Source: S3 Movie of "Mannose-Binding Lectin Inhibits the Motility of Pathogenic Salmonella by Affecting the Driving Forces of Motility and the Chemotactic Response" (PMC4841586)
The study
The authors add mannose-binding lectin (MBL), a serum protein of innate immunity that binds sugars on microbial surfaces, to Salmonella enterica serovar Typhimurium. They test swimming, rotation of single flagella, the energy supply of the flagellar motor, and chemotaxis.

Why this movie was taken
It belongs to the swimming assay, as a comparison with MBL. Cells were treated with a 1/5 dilution of antibody against LPS (O antigen), a component of the cell surface. Companion movies show cells in motility buffer alone and cells with MBL. Cells were grown to early stationary phase, diluted in motility buffer, treated, and put in a flow chamber between a coverslip and a glass slide. Single-panel dark-field view (40x objective): no fluorescent marker; objects that scatter light look bright on black. The strain is probably the wild type, st1wt, but the caption does not say. The methods give recording at 30 frames per second; the playback rate, time after treatment and scale are not stated for this file.

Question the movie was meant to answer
How are the cells distributed, and how do they move, in the presence of anti-LPS antibody?

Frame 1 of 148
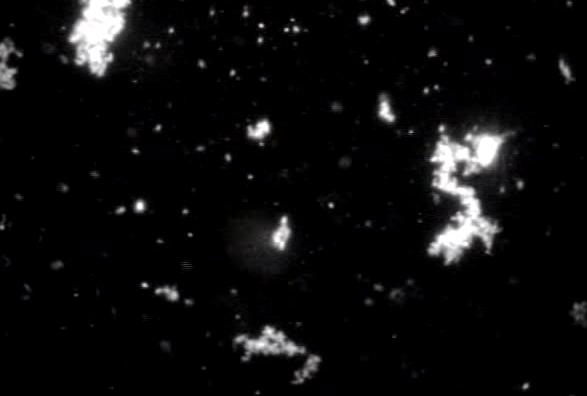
Antibody against the O antigen has already gathered many of these Salmonella into clumps. Each bacterium is a rod a few micrometres long, normally driven by several flagella whose rotary motors run on the proton flow into the cell. In other work, counterclockwise rotation bundles the filaments and pushes the cell in a smooth run, while switching to clockwise loosens the bundle and makes the cell tumble. The outer membrane is covered with LPS, whose repeated O-antigen sugars offer many copies of the same epitope. An antibody with two or more binding arms can therefore bridge neighbouring cells, and the test is whether coating and cross-linking the surface also stops swimming.

Here the aggregates are branched and open, with knobbly, cell-sized edges, as expected if cells and small clusters stuck where they first touched instead of packing tightly. They range from a few cells to large masses too bright to resolve, so agglutination is well advanced. Many single cells or very small groups remain dispersed between them, some out of focus and so at other depths. A few show fine striping, probably from interlaced video, which hints that they are moving fast, but one frame cannot show whether free or clumped cells swim.

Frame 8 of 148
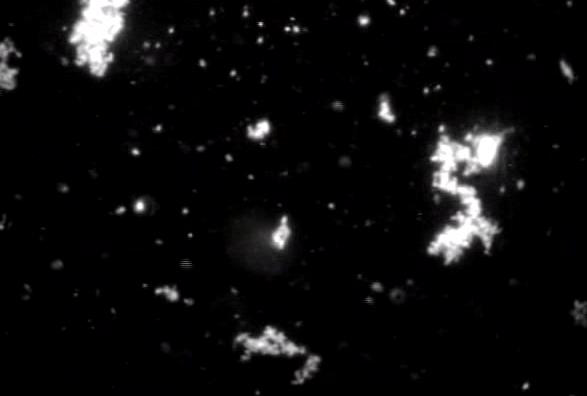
The antibody-linked clumps hold firm over these seven frames, about a quarter of a second if playback matches recording. Their branches hardly bend or shift, so the cross-linked cells either are not driving with their flagella or push in directions that cancel, against a mass that is heavy or stuck to the glass.

Some dispersed cells are still turning. Cells near the small groups below the large branched clump, and a few elsewhere, switch repeatedly between bright, dim and striped without leaving their places. This corrects my first reading: striping here marks scattering that changes between the two interlaced fields, not travel. A rod turning or wobbling in place would do this. Powered flagellar motors could turn it, but so could thermal motion, because a rod in dark field probably throws its light in narrow directions and a tilt of a few degrees may be enough. One cell beside a small cluster fades, having tilted or left focus. Most other single cells in focus stay put, and I see no clear run.

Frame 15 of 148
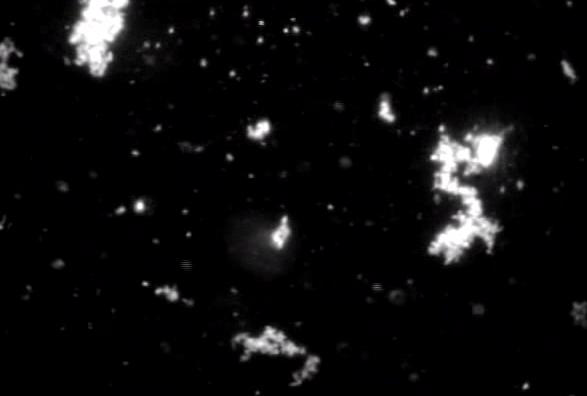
Several dispersed cells keep changing orientation on the spot, while the agglutinated clumps keep their outline and neither gain nor lose cells visibly. Only the thin free arm at the foot of the large branched clump sways slightly. Below that clump, one cell dims over a few frames, nearly vanishes, then returns striped in the same place. A rod that turns and scatters light differently with angle explains this better than one swimming away. A bacterium beside the small cluster to its left brightens in place near the end.

Blinking also occurs at other depths: one defocused cell appears as a ring for only a few frames, and another emerges below the branched clump, first striped and then as a blurred disc. Cells away from the focal plane are more likely to be suspended than stuck to the glass in focus, though brief vertical passage could also explain these two. Either flagellar motors or thermal motion could turn them, since no body rotation is resolved. I can follow no cell along a clear run.

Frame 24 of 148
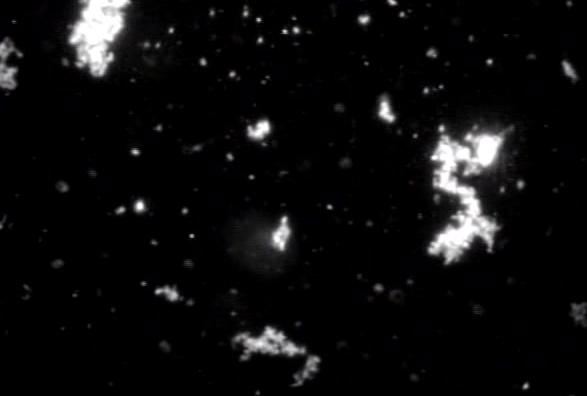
The antibody-linked clumps keep their shape, apart from the thin arm at the foot of the large branched clump, whose tip has swung by a fraction of a body length. A few cross-linked cells in a narrow branch would probably bend this much under thermal motion. The dispersed cells still change orientation without travelling. The cell below the branched clump goes from striped to bright, then dims and partly recovers, yet is almost exactly where it was in the earlier notes. A swimming cell would probably have moved several body lengths by now, so its flashes fit a rod turning or wobbling, either tethered or merely suspended and not swimming.

Two defocused cells, one low in the field toward the large clump and one under the small left-hand cluster, appear as rings for a few frames and fade. Neither ring shows an obvious change in diameter, which makes the vertical passage I suggested less likely than brief scattering from a turning cell. Whether motors or thermal motion turns them is not resolved, and I see no clear run.

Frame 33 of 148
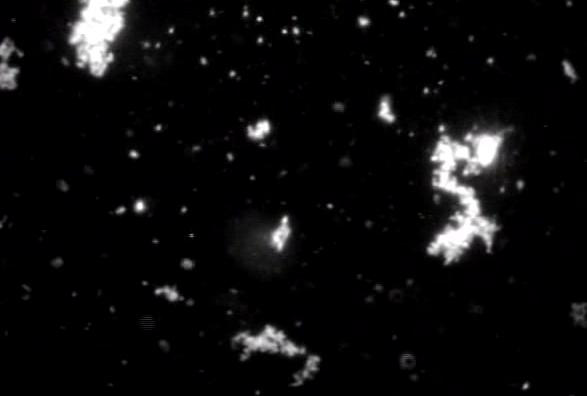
The same few dispersed bacteria keep turning without travelling. Below the large branched clump, the familiar cell flares and is striped in frame 25, is dim two frames later, then flickers weakly at the same spot. Such a change within one video frame, about a thirtieth of a second at the recording rate, needs only a few degrees of tilt if the rod scatters in a narrow direction. Thermal motion turns a sphere of one micrometre radius by about four degrees in half that time, using the coefficient given in other work (PMC3329434), so the speed alone does not require a motor.

The defocused cell lower in the field shows faint stripes, disappears, and returns as a ring close to where I noted it before. Its return further weakens the idea of cells passing vertically through. It need not be tethered, because a suspended cell that does not swim would also be found close by after half a second. A striped patch below the small left-hand cluster may be the other ring cell returning.

Some small cells shift slightly, probably by Brownian jostling. The agglutinated clumps keep their form, and I can follow no run.

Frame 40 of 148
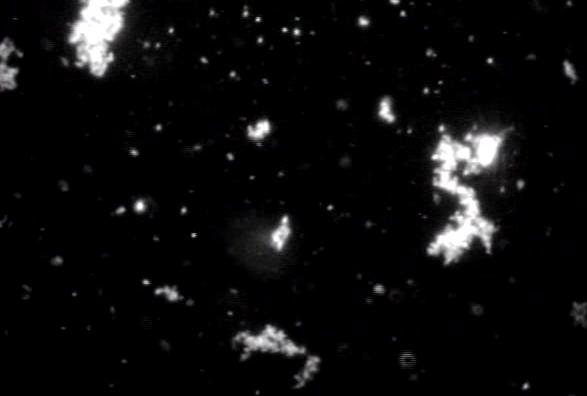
At least three dispersed cells near the large branched clump keep changing orientation in place, each on its own schedule. The familiar cell stays dim until it is striped in frame 39 and bright in 40, while the bacterium just beside it brightens at 35 and is striped at 37 and 40. Because the two are out of step, flickering light or a shared fluid movement is unlikely, which leaves separate motion of each cell.

The ring cell is bright at 34, gone at 35, already back as stripes at 36, faint by 38 and a clear ring again by 39, always close to one place. Its returns are two and three frames apart, so they show no steady rhythm of the kind expected from a cell spun by its motor on a tether; irregular turning fits better. Another defocused cell shows only at 37 and 38 and could be turning or passing vertically.

The agglutinated clumps keep their form, and I can follow no swimming run.

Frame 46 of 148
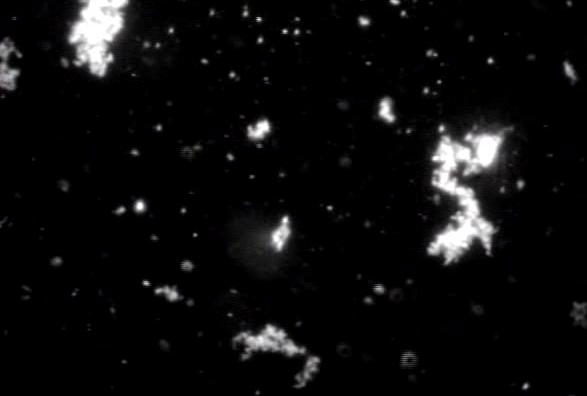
Turning in place continues, still without a regular beat. The defocused ring cell below the large branched clump fades from frame 40 to a minimum around 42 and 43, then is a clear ring again by 45 and 46. With its flashes at 34, 36 and 39, its returns are now two to six frames apart, which suits irregular turning better than a motor steadily spinning a tethered cell.

The familiar cell dims at 42 while its neighbour is bright, then brightens from 43 to 45 as the neighbour dims. By 46 both scatter well, so a fixed mechanical link between them is doubtful.

The ring cell below the small left-hand cluster flares at 42 and 43 near its earlier place, so it too has not swum off. Other defocused cells appear only briefly and could be turning or passing vertically. The agglutinated clumps keep their form, and no cell makes a traceable run.

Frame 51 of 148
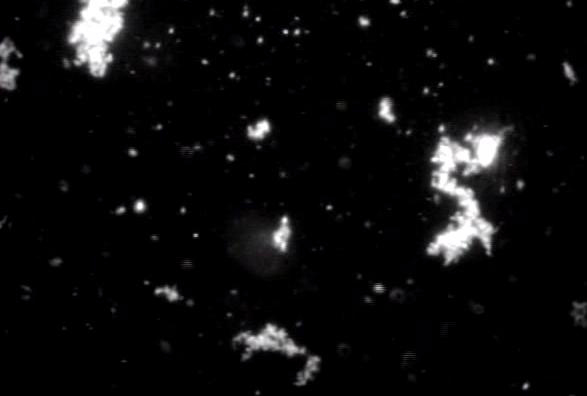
The dispersed bacteria keep changing orientation in place and still show no steady rhythm. The ring cell below the large branched clump is bright at 46, weak and striped at 47, a clear ring at 48, nearly lost at 49 and 50, then faintly striped at 51. Returns only two frames apart, beside earlier gaps of up to six, fit an irregular wobble better than steady rotation. Thermal turning would be irregular in this way, though a motor that starts and stops could be too.

A cell just above the small left-hand cluster also drops sharply after 48, while the familiar cell recovers from its dip at 48 to be bright at 50 and 51. That contrast again points to separate cell motions and not changing illumination. A faint striped patch appears at 50 and 51 between the ring cell and the large clump, perhaps another cell turning or passing out of focus.

The agglutinated clumps stay whole, but the middle of the branched clump has begun to lean sideways by a small fraction of a body length, so its cell bridges flex. I can trace no run.

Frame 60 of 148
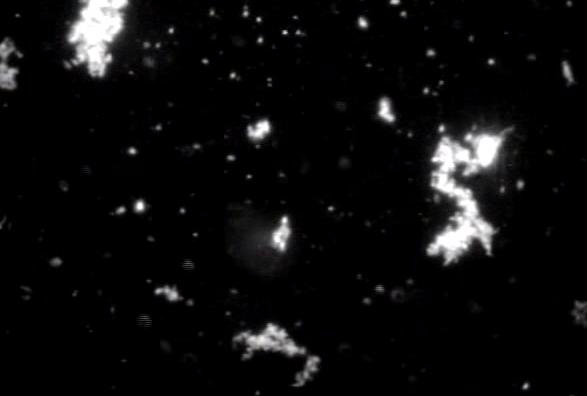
Some dispersed bacteria are still turning fast without going anywhere, while the antibody-linked clumps flex slightly but stay whole. The familiar cell below the large branched clump is bright at 51 and 53, dimmer at 54, striped at 55, strongest at 56, nearly lost at 59 and partly back at 60. It stays within about a body length throughout, and the uneven gaps fit the irregular turning I described last time.

The ring cell below the small left-hand cluster returns near its earlier place at 55 and 60, and the cell just above that cluster keeps recovering from its dips. Both could be held, or simply suspended and not swimming. The striped patch between the lower ring cell and the large clump is gone by 54 and does not return here, so it could have been a passing cell.

On the side of the large aggregate at the upper left, a small cell-sized piece has swung outward on its attachment, as a cell bound at one end would under thermal motion. Other small cells shift by less than a body length, as Brownian motion would allow. No cell swims here, and the cause of the turning is not resolved.

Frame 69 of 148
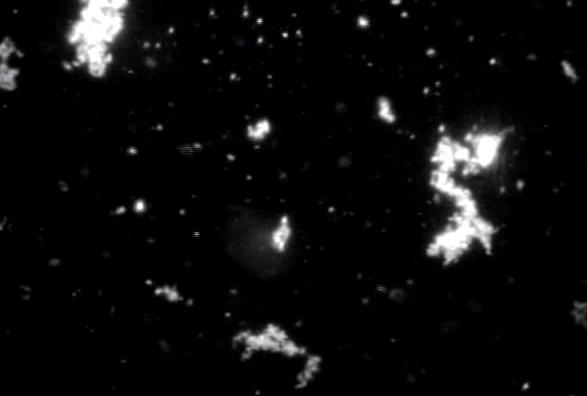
Turning without travel continues, and the cells between the two branched clumps show it best. The familiar cell dims by frame 63, is bright at 65, striped at 66 and 67, and weaker again at 69, while its neighbour is bright at 63 but dimmer at 65. The two remain out of step, and neither travels more than Brownian motion would allow, so each turns on its own without swimming.

Lower down, a defocused cell, probably the ring cell I have been following, is a clear ring at 65, striped at 66, almost lost at 67 and gone at 69. A second faint ring, between it and the large clump, shows at 63 and from 65 to 69 at one place. If this is the striped patch I suspected of passing through, it is more likely another cell turning where it is.

The large clumps stay whole, with the middle of the branched one leaning a little further sideways. The small elongated group at the right edge tilts by roughly 15 degrees, as a loosely attached or suspended cluster would under Brownian motion. I can follow no run.

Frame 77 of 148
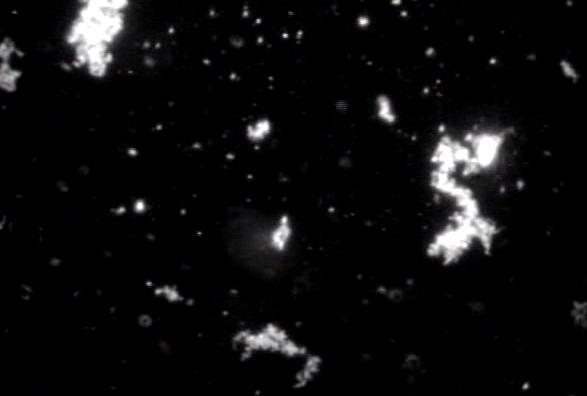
Cells that have escaped the clumps keep turning, and this interval adds another, well away from those I have followed. The defocused cell beside the small elongated group above the large branched clump is faint at 69, strengthens through 72 to 74, then is striped at 76 and 77, all near one place. Turning in place explains this better than swimming past, although slow tilting could account for the gradual rise.

The familiar cell stays strong or striped from 70 to 76, then dims, while its neighbour nearly vanishes from 72 to 74 and returns at 76, keeping them out of step. Both ring cells return near their earlier places and are clear at 77. The cell above the small left-hand cluster flashes at 74, is striped at 75 and fades at 76 where it flickered before, so it is turning and not passing vertically. Nothing here tells motors from thermal motion.

The small group at the right edge tilts a little more. The large aggregates stay whole, and I can follow no run.

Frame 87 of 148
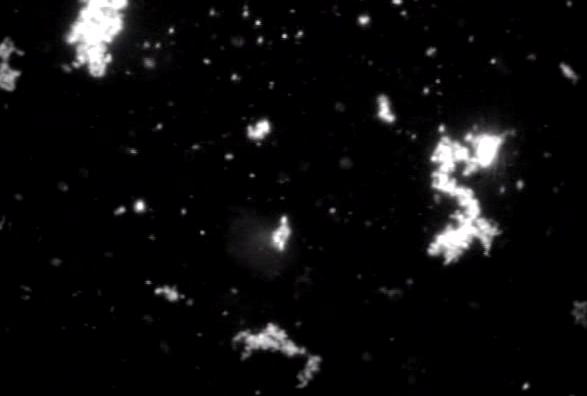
Cells outside the clumps keep turning without leaving their places, and the newly found cell beside the small elongated group does so repeatedly. It is striped at frame 77, faint at 79 and 80, striped again at 82, a clear disc at 84 and faint by 87. That return counts against one slow tilt and fits repeated turning, by a motor or by thermal motion.

The ring cell below the small left-hand cluster vanishes by 79 and comes back striped at 84 and 85, while the lower ring cell fades and stays weak. The familiar cell is strong at 79 and 84, then weak at 87. Its neighbour fades after 77 and stays nearly lost, having probably left focus.

The thin arm at the foot of the large branched clump is striped along its length at 87 because it is moving sideways between the two fields. A narrow chain of cells that bends freely explains this, driven by thermal motion or by flagella on its cells. The rest of the clump keeps its form. Some small free cells drift by about a body length or less, as Brownian motion allows, and I can follow no run.

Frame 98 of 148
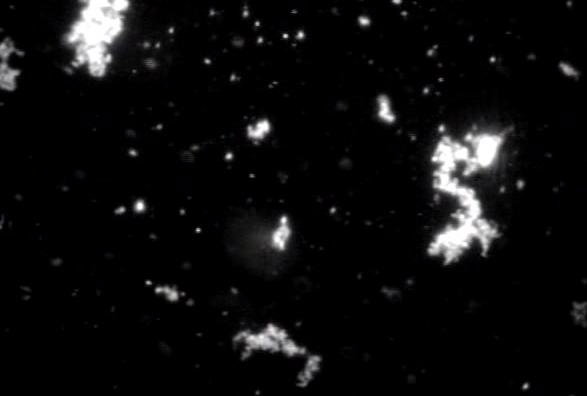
Cells outside the clumps still turn in place, while a thin arm of the large branched clump swings. The sideways movement seen in that arm at 87 continues until about 92, carrying its tip roughly a quarter of a body length, after which the tip rests in the new position. The branch is therefore flexible, as a chain only one or a few cross-linked cells wide would be; thermal motion probably suffices, but a push from flagella is possible. The large aggregates otherwise stay whole.

The familiar cell below this clump flashes strongly and striped at frame 89, then is faint near its place in the frames from 91 to 98. It has perhaps turned to an angle that scatters little light or shifted in depth, so I would not infer a stopped motor. The cell beside the small elongated group is striped at 91 and again at 96 near its usual place.

A defocused cell just above the small left-hand cluster is striped at 89 and faintly visible there at 98, and is probably the cell that flashed at 74. The small group at the right edge tilts further, by about 10 degrees, as thermal motion would allow. I can follow no run.

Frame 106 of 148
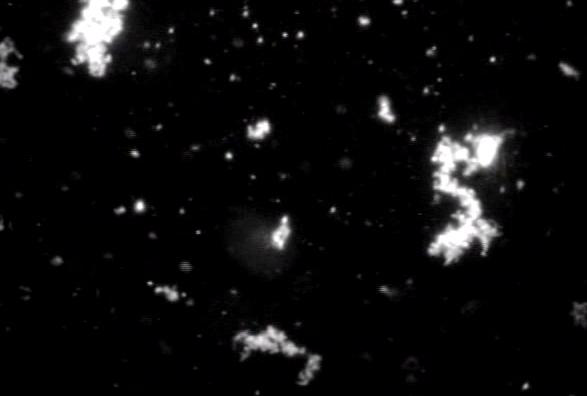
The bacterium just above the small left-hand cluster shows most clearly how fast these cells turn. It is faintly striped at frame 99, gone at 101 and 102, then sharply striped at 103 and 105 and filling in at 106, all near one place. At 103 and 105 it is more than six times brighter in one field than in the other, about a sixtieth of a second apart at the recording rate. Its body must turn through the angle that scatters light in that time. The flashes keep no rhythm, so they do not show motor-driven spinning; a thermal tilt of a few degrees may be enough, and an active wobble remains possible.

The familiar cell stays faint until it flares weakly, striped, at 106, so its quiet spell was not a lasting loss of movement. The lower ring cell returns striped at 102 and 103, then weakens.

The thin arm of the large branched clump is striped along its length at 106 and is again moving sideways by a fraction of a body length, so it bends freely. The clumps otherwise stay whole, and I can follow no run.

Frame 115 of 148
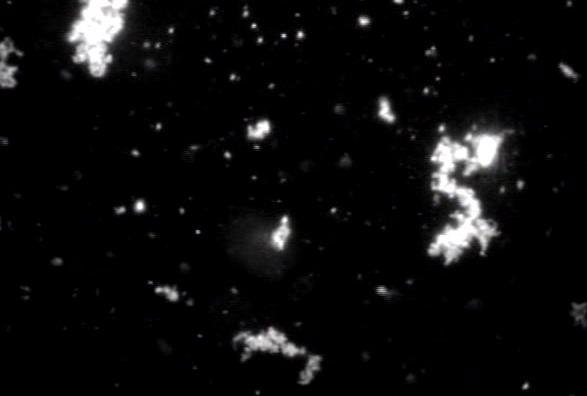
The cells outside the clumps keep turning, and the familiar cell below the large branched clump is now almost touching its ring-shaped neighbour. That ring has been visible beside it since the first frame, about two body lengths away then, and by frames 107 to 112 the gap is closed in projection, with the ring still at a different depth. The familiar cell is a dim spot at 107, brighter and striped at 109 and flares, striped, at 115. These are two separate bacteria that have drifted closer, as suspended cells would.

The cell beside the small elongated group is striped at 109 and 112, fainter at 113 and a disc at 115, near its usual place. The lower ring cell is gone by 111 and faintly back at 113.

The thin arm of the branched clump swings a little further to the same side without striping, so it moves more gently now. The small group at the right edge begins to turn back toward upright. The antibody-linked aggregates stay whole, and I can follow no run.

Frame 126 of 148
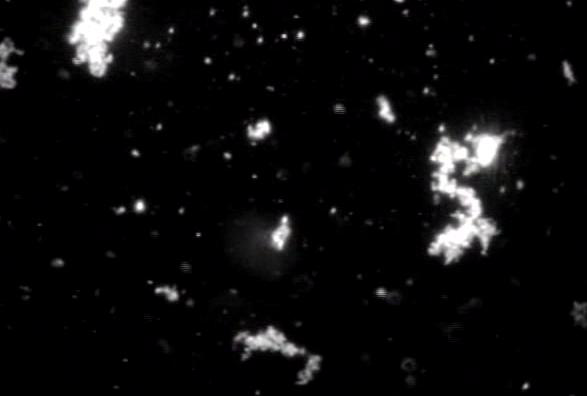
The dispersed cells keep turning where they are, and the small group at the right edge makes the largest movement so far. It swings by about 30 degrees toward upright in eleven frames, reversing its slow tilt. Joined cells that rock back and forth in this way are probably driven by thermal motion, although flagella on some members could contribute.

Below the large branched clump, the ring stays beside the familiar cell from frame 121 to 126 while the bright spot flickers, becoming striped at 124 and strong at 126. The two behave independently, as expected of separate bacteria at different depths.

The lower ring cell, gone at 115, returns as a ring at 119, is striped at 121, fades by 124 and is a ring again at 126. The ring cell below the small left-hand cluster is striped at 121, and the cell beside the elongated group is bright at 126. Their repeated returns show continued turning and no swimming, but do not show what drives it. The thin arm of the branched clump swings part of the way back. The large agglutinated clumps stay whole, and I can follow no run.

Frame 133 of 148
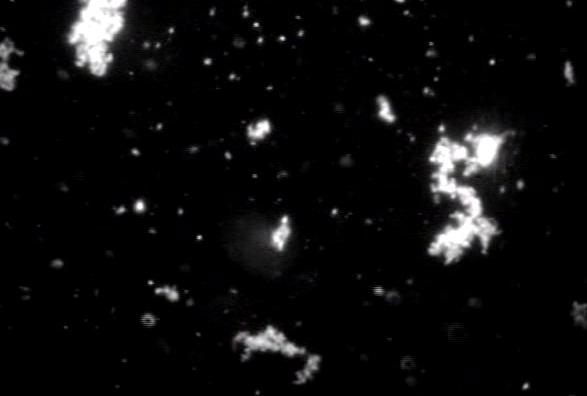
The dispersed bacteria keep turning, and the pair below the large branched clump is again easy to separate. The familiar cell drops from a flare at frame 126 to a dim spot at 127, stays weak through 129, then returns striped at 131 and bright by 133. The faint ring beside it persists through both states, as a second bacterium at another depth would.

The lower ring cell is striped at 128, a clear ring from 129 to 132 and weak and striped at 133, so it too can change sharply within a frame. The ring cell below the small left-hand cluster returns striped at 131 and is a strong ring at 133, near its earlier place. These returns show bodies that turn without swimming; motors and thermal motion both remain possible, since no rotation is resolved.

The small group at the right edge turns about another 12 degrees toward upright, continuing its swing at a slower pace. The large agglutinated clumps stay whole, and I can follow no run.

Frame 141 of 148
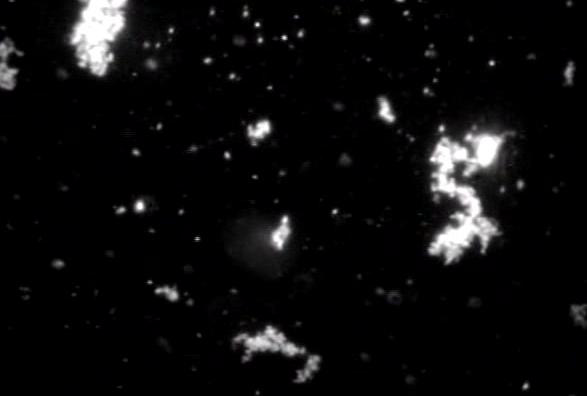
The flickering cells go quiet one after another here, probably because each is turned to an angle that scatters little light. The familiar cell below the large branched clump is bright at frame 134, striped at 136, faintly striped at 137 and only a weak spot by 140 and 141. The ring beside it persists almost unchanged.

The ring cell below the small left-hand cluster is striped at 134 and gone from 136, and the lower ring cell also fades from view. The cell beside the small elongated group instead brightens at 136, weakens by 140 and partly recovers at 141, so a shared loss of light is unlikely. Earlier quiet spells ended in renewed flashes, so this one need not mean that movement has stopped.

Bound cells can still pivot. The group at the right edge turns about 15 degrees more and passes upright, and the small piece on the side of the upper left aggregate swings down on its attachment. The antibody-linked aggregates otherwise stay whole, small free cells barely shift, and I can follow no run.

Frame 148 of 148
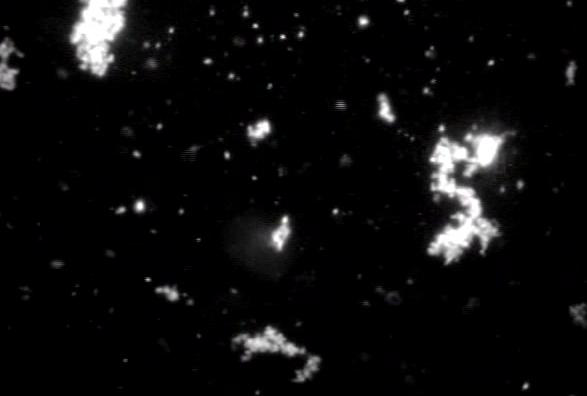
Some dispersed bacteria flash again, so their quiet spell was a pause in visible scattering and not an end to turning. The ring cell below the small left-hand cluster is faintly striped at frame 143, a clear ring at 145, sharply striped at 146 and 147 and gone at 148, near its earlier place. The defocused cell above that cluster is striped at 143 and then fades, and the cell beside the small elongated group is striped at 148. The familiar cell brightens briefly at 144 and 145 before weakening beside its persistent ring, and its long-lost neighbour reappears, striped, at 147 and 148.

The large antibody-linked aggregates stay whole, and I can follow no run. Over the whole movie, O-antigen cross-linking probably explains the clumps. Cells outside them turn but wander no further than Brownian motion would carry them, and they show no rhythmic rotation, so working motors are not demonstrated. This movie cannot tell whether antibody stops the dispersed cells, their motors are inactive or they were nonmotile before treatment.

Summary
The antibody can bridge neighbouring *Salmonella* through repeated O-antigen sugars on LPS. Branched, open clumps were already present at frame 1, so their assembly was not seen. Through frame 148, about 5 seconds if playback matches recording, the large clumps neither grew nor broke up visibly. They stayed in place but were not rigid: the thin arm at the foot of the branched clump swung by about a body length (frames 20 to 120), its middle leaned and partly returned, and a small piece on the side of the upper left aggregate pivoted on its attachment (60 and 133 to 148).

Between the clumps, single cells or very small groups wandered as Brownian particles do, most by a body length or less. A few repeatedly changed their scattering without swimming off, sometimes within one video frame (103 and 105; 146 and 147). These cells turn, but they wander measurably while the objects truly stuck to the glass neither move nor flicker, so most are probably suspended and not held. Their flashes keep no rhythm. Thermal turning may explain them, and motor activity is neither shown nor excluded. The small group at the right edge turned by nearly 60 degrees between 115 and 141. I traced no swimming run.

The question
With anti-LPS antibody, the cells are unevenly distributed: large branched aggregates, small clusters and many dispersed cells coexist (frames 1, 40, 69, 115 and 148). The large aggregates stay in place, free cells drift slightly in differing directions, and a few flicker (frames 24 to 60 and 99 to 106). No cell makes a traceable run.

The companion movies strengthen this answer. Cells in motility buffer alone are dispersed, and nearly half of those followed swim along smooth paths many body lengths long. With MBL the cells are also dispersed, and some still swim across a shared sideways drift. The same tracking finds no such path here, so clumping and lack of swimming go with the antibody. Very fast or out-of-focus swimmers could still be missed, and one field per condition without a pre-treatment view cannot prove the cause. In other work, IgA against an O antigen inhibits *Salmonella* motility as well as agglutinating the cells (PMC7117778).

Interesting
1. Single cells outside the clumps do not swim either. Antibody bound to one cell may be enough to stop it: in *Vibrio cholerae*, antibody against the O polysaccharide blocks motility below the agglutinating dose, and Fab fragments do not (PMC7683404). Whether this holds here is a guess. Comparing intact antibody with Fab on single *Salmonella* would test it.

2. Turning is visible, but its motor is not. The flicker is irregular, unlike the rhythmic rotation of the tethered cell in a companion movie. High-speed progressive imaging, with and without a protonophore and in a paralysed *motA* mutant, would separate motors from thermal motion.

3. Many cells remain outside clumps. They could carry less O antigen, be coated without having met a partner, or have been nonmotile from the start. In other work, swimming speeds up agglutination by making cells collide (PMC10232770), so cells that stopped early might never meet a clump. Labelled antibody with viability staining would help.

4. Thin and small structures move most. The right-edge group rocks both ways and the thin arm sways, as Brownian motion would allow; flagellar drive is possible but unsupported. Comparing similarly sized clusters of wild-type and *motA* cells would distinguish these.

